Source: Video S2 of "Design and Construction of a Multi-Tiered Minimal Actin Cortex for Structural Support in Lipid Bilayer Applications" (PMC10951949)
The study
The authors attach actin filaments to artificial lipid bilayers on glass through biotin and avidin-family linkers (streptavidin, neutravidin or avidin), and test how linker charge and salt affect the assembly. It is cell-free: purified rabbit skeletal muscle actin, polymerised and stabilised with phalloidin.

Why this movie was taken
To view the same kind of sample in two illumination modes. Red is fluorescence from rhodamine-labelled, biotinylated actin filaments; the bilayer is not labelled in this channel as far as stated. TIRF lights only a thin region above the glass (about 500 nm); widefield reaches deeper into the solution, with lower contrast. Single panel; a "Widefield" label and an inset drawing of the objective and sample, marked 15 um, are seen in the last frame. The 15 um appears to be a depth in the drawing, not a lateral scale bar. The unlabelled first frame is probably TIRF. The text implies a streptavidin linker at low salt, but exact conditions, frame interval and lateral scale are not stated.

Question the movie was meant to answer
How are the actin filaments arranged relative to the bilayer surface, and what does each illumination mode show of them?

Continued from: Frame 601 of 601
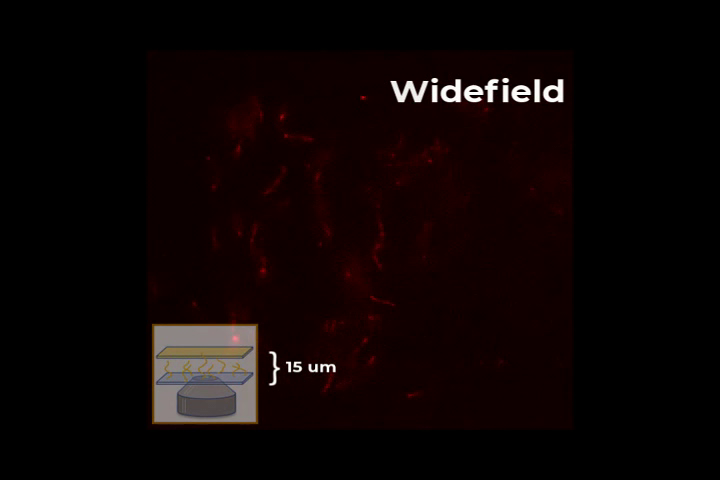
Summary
This cell-free cortex mimic ties stiff, phalloidin-stabilised actin to a lipid bilayer through biotin–avidin-family links. With no motors and no appreciable subunit turnover expected, its motion is probably mainly thermal. Times are frame numbers because the interval is unstated.

In TIRF (frames 1 to about 200), surface actin is sparse: puncta, short rods and a few curved filaments. Rods shorten and regrow from steady points, as tethered filaments tilting through the evanescent field would. The arched filament swings about an attachment apparently partway along it (frame 29). Some spots vanish, and fixed spots dim slowly and unevenly (by about a quarter on median between 73 and 149), so bleaching probably contributes and not all actin is shown to be stably anchored.

Around frames 180–291, illumination and probably focus change: fixed spots on the denser edge brighten in place, surface spots elsewhere dim nearly together, and longer strands appear. In widefield (from about 291), filaments bend, cross and blur at uneven heights. The bright, sharp zone moves from the denser to the sparse side, peaking there near 435, so the filling of the empty side is probably a change of focus or lighting, not assembly. Some crossing regions persist (403–469), and the central filament fades to haze (535) then returns (547), so focus rather than loss explains its disappearance. The stillness from about 563 is a held image.

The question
The movie answers this partly. Near the bilayer, actin forms a sparse, discontinuous population, apparently held at scattered points with mobile free lengths, rather than a flat meshwork (frames 1–149). Companion movies from the same paper support this by contrast: under conditions labelled attractive, TIRF shows long stretches of filament at the surface. TIRF isolates the low segments but cannot distinguish a risen filament from a detached one. Widefield shows longer filaments and haze from actin outside the focal plane (frames 291–559, clearest at 469), supporting a loose layer extending into solution.

The two modes do not clearly show the same filaments at the same focus, so bilayer attachment of the upper actin is inferred. Neither linkers nor the bilayer are visible, and the drawn 15 µm cannot be measured from this movie.

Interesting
First, some filaments pivot about one end, while the arched filament seems held partway along (frames 29–57). Sparse, randomly placed links could leave long free arms that soften the layer. I am fairly confident of restraint, less so of its molecular cause. Imaging labelled streptavidin with actin while varying biotin density would test it.

Second, crossings persist as their arms move (403–469), yet one corner on the formerly empty side opened into a gap and closed again (515–523). Since tetravalent streptavidin can bridge two biotinylated filaments, it may crosslink the network as well as anchor it, but this corner was not firmly joined. Confidence is low, because projection can mimic junctions. Two-colour filaments imaged in 3D, with free biotin added to block open sites before the filaments mix, would test this.

Third, the long central filament and a curved strand beyond its upper end keep their general courses through widefield, although unattached actin should wander. The upper tier may hang from surface anchors through long or linked filaments. Confidence is low. Confocal stacks after washing, compared with non-biotinylated actin, could trace whether the strands reach the bilayer.

